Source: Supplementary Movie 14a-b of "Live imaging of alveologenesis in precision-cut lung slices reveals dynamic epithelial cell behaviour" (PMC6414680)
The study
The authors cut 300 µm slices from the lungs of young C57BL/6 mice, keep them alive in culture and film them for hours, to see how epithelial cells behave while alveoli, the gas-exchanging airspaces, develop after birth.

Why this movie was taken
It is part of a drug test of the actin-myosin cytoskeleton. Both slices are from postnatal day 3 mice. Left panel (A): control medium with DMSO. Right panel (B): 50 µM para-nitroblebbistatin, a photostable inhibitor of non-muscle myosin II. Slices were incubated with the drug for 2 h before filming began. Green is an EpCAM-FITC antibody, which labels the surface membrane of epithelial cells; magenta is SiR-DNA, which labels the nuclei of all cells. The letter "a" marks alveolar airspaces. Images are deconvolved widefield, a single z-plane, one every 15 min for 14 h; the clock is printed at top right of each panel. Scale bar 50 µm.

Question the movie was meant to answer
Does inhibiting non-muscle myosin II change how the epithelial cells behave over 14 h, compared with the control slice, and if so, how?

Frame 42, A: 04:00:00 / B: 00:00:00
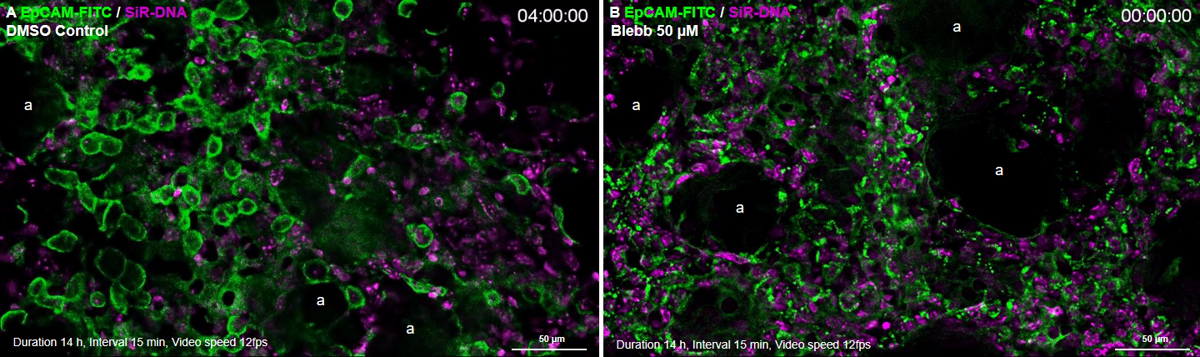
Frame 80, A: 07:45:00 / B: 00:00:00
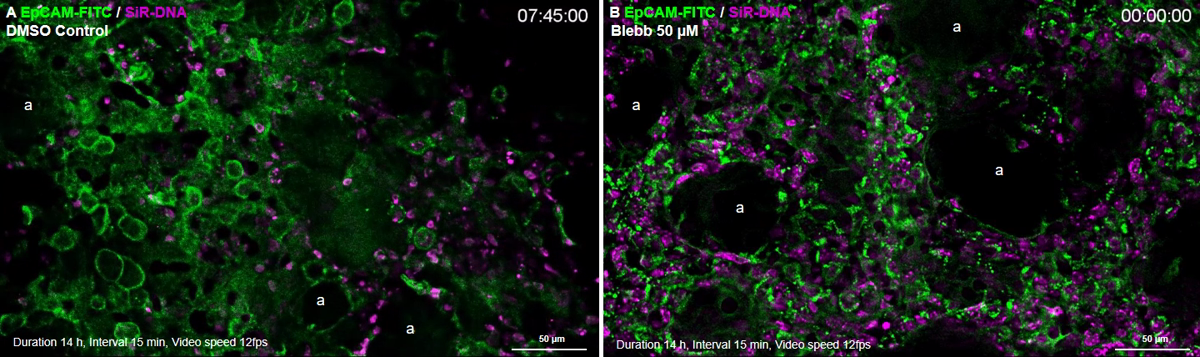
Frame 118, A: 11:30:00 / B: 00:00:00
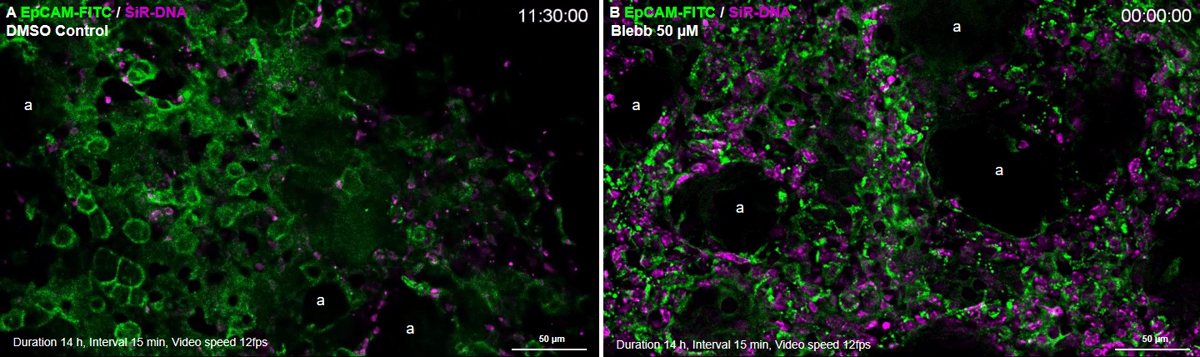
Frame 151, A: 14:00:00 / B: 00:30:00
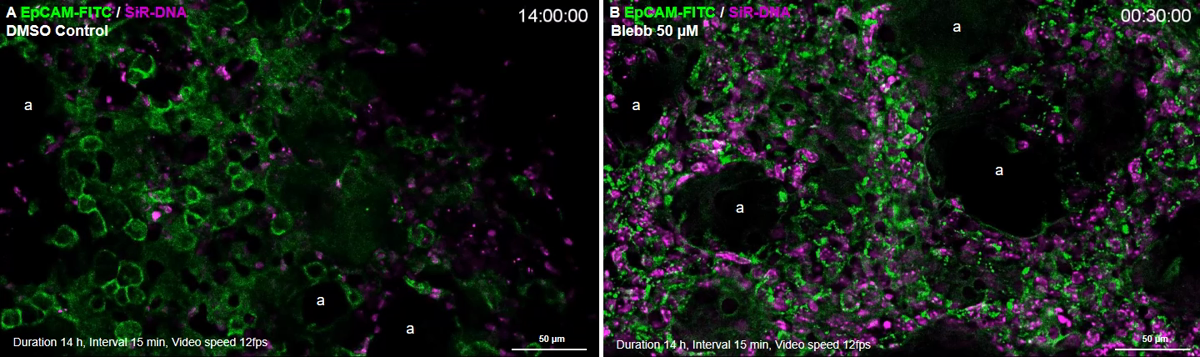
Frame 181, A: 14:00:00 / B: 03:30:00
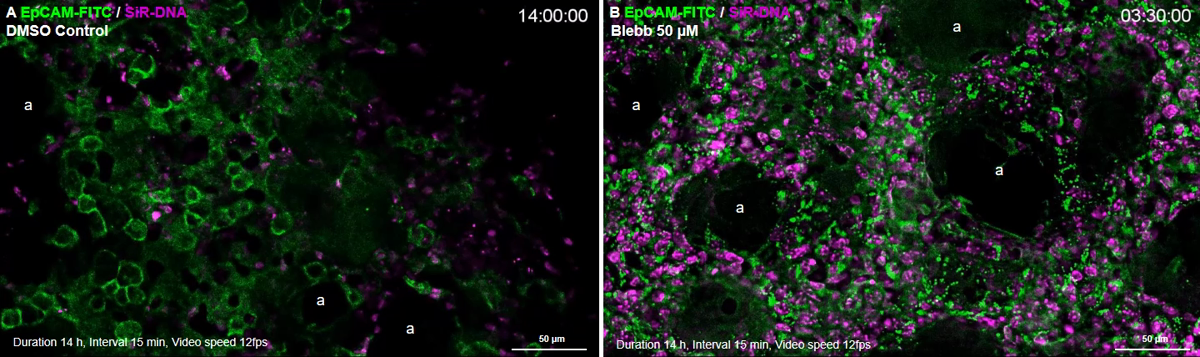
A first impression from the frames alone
A single epithelial cell develops a ring-within-a-ring outline and its nucleus is displaced to one side. At time zero this cell has one EpCAM ring around a central nucleus. From about 3:45 a second lobe lies against its upper side. From about 8:45 to 12:45 an EpCAM-bounded inner ring sits inside or over the outer outline, and the SiR-DNA signal is pushed to the opposite lower side. By 14:00 the structure looks more open and angular with a curled inner arm. The notes mention this cell only as keeping its neighbours. A nested outline with an eccentric nucleus is the geometry of a cell-in-cell structure (entosis or engulfment), which in other epithelia depends on actomyosin. A large EpCAM-lined vacuole, a deep membrane fold or two cells overlapping in depth would look similar. Overlap is the simplest alternative because the tissue moves through the single plane.

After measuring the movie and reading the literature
A nested cell outline, probably a small cluster
In one untreated newborn-mouse lung slice, a round epithelial object shows a ring inside its outline for a few hours; three of four similar objects followed elsewhere opened into ordinary touching cells, so one cell swallowing another is possible but is not shown.

The tests that would settle this, a z-stack through the object and a count of its nuclei, cannot be run on the published single plane. The cause is therefore inferred, for one object.

What is seen: in the control slice, a round EpCAM-positive object gains a lobe on its upper left by about 3 h, a curled inner arm near 5 h and a nearly closed inner ring, 7-8 µm across, at 10.25-11.5 h. The ring breaks up by 13 h. From about 6 h the DNA signal lies 1.4-2.9 µm off centre, mostly away from the ring.

One premise fails. The object is not a plain ring at the start: a membrane crosses it at 0.25-1 h. The bright part of that membrane moves about 160 degrees in 5 h, beyond all 28 control windows, whose largest change was 90 degrees. But the measurement depends on the chosen centre, and the tracker failed on a cluster that visibly rearranges, so rotation is not proven.

Four other nested-looking objects were followed. Three of four ended as cells side by side: one in this same panel and two in Movie 3A. The fourth, also in 3A, counts against the simple reading: the middle of three stacked outlines comes to lie inside its larger neighbour, and a faint inner ring remains there at 8 h. Movie 3A has no DNA label and its field drifts, so this could be overlap in depth. In a survey of twelve automatic picks per movie, nested looks were clear in one of twelve in 14A, none of twelve in 15A and three, possibly four, of ten usable in 3A.

Focus also counts against a real change: the field is blurriest at 7 and 11 h, and the second minimum coincides with the best ring. Nearby tissue, however, stays nearly unchanged from 8.5 to 13.5 h while the object varies.

A small group of adhering cells crossing the plane is the most likely reading, about 62%. Cell-in-cell, about 10%, predicts entry and two nuclei; neither is seen, but DNA signal has faded threefold, so absence is weak evidence. Published entosis has similar geometry.

The paper's figures and descriptions examined do not mention the object. Its review file mentions rotating spheroid-like groups, left uninvestigated. The authors' 11-slice stack at 10-12 h would decide. No conclusion about myosin follows.

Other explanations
1. Unattached overlap in depth or focus drift through an indented cell, about 17%. For: sharpness minimum at 11 h, single widefield plane. Against: stable nearby tissue in 14A. In 3A nearby tissue also drifts (r falls from 0.94 at 2.0 h to about 0.2-0.3 by 8 h), so drift may contribute to all comparison objects.
2. True cell-in-cell, about 10%. For: ring with nucleus opposite, as in the crescent outer nucleus of A431/MCF7 entosis; 3A object 1 has an entry-like sequence. Against: early internal wall, no entry event or inner nucleus seen in the target, ring opens again within about 2 h. 3A has no DNA label, so its object 1 proves nothing either way.
3. EpCAM-lined vacuole, lumen or fold in one cell, about 8%. For: one visible nucleus, faint core. Against: side lobe. Not excluded.
4. Dying cell, about 3%. Outline patchy at 10-12 h, but no condensed nucleus and clear outline at 14 h.

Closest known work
Nearest: PMC6414680 (opened): same data, clustering in the text and rotating spheroid-like groups in the review file. Left as new: only the description of this one object.
PMC5624876 (opened passages): entosis in A431 and MCF7; round inner cell, crescent outer nucleus pushed aside, stages of hours. Differs: tumour lines, inner cell with nucleus shown, 9 of 13 degraded and 4 of 13 exited.
PMC11949025 (opened passages): live slices, AT2 clustering, ballooning and flattening; no hit for rotation or cell-in-cell.
PMC7658195 (opened passages): EpCAM-labelled P3 slices, migration. PMC9803321 (opened passages): 3D doublet model; no rotation hit.
Abstracts only: PMC4686989, PMC9943890 (collective epithelial rotation); PMC9816111, PMC12524069 (entosis elsewhere). Spiral walls in rotating cell pairs are recalled only; not found by the searches.

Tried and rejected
Ring score versus sharpness: null but weak. Polar frame-to-frame correlation: about 85 degrees of counter-clockwise turn in green by 5 h, dominated by static features. Wall tracker failed on the 3A trio. One 3A crop held no usable cluster. Comparing near-field stability in 3A did not rule out drift. Nested outlines not counted in drug panels: EpCAM is fragmented in blebbistatin. Literature searches for doublet rotation gave no direct match. My first draft said similar objects all resolve into cells; the added check found one that does not, so that claim is narrowed.

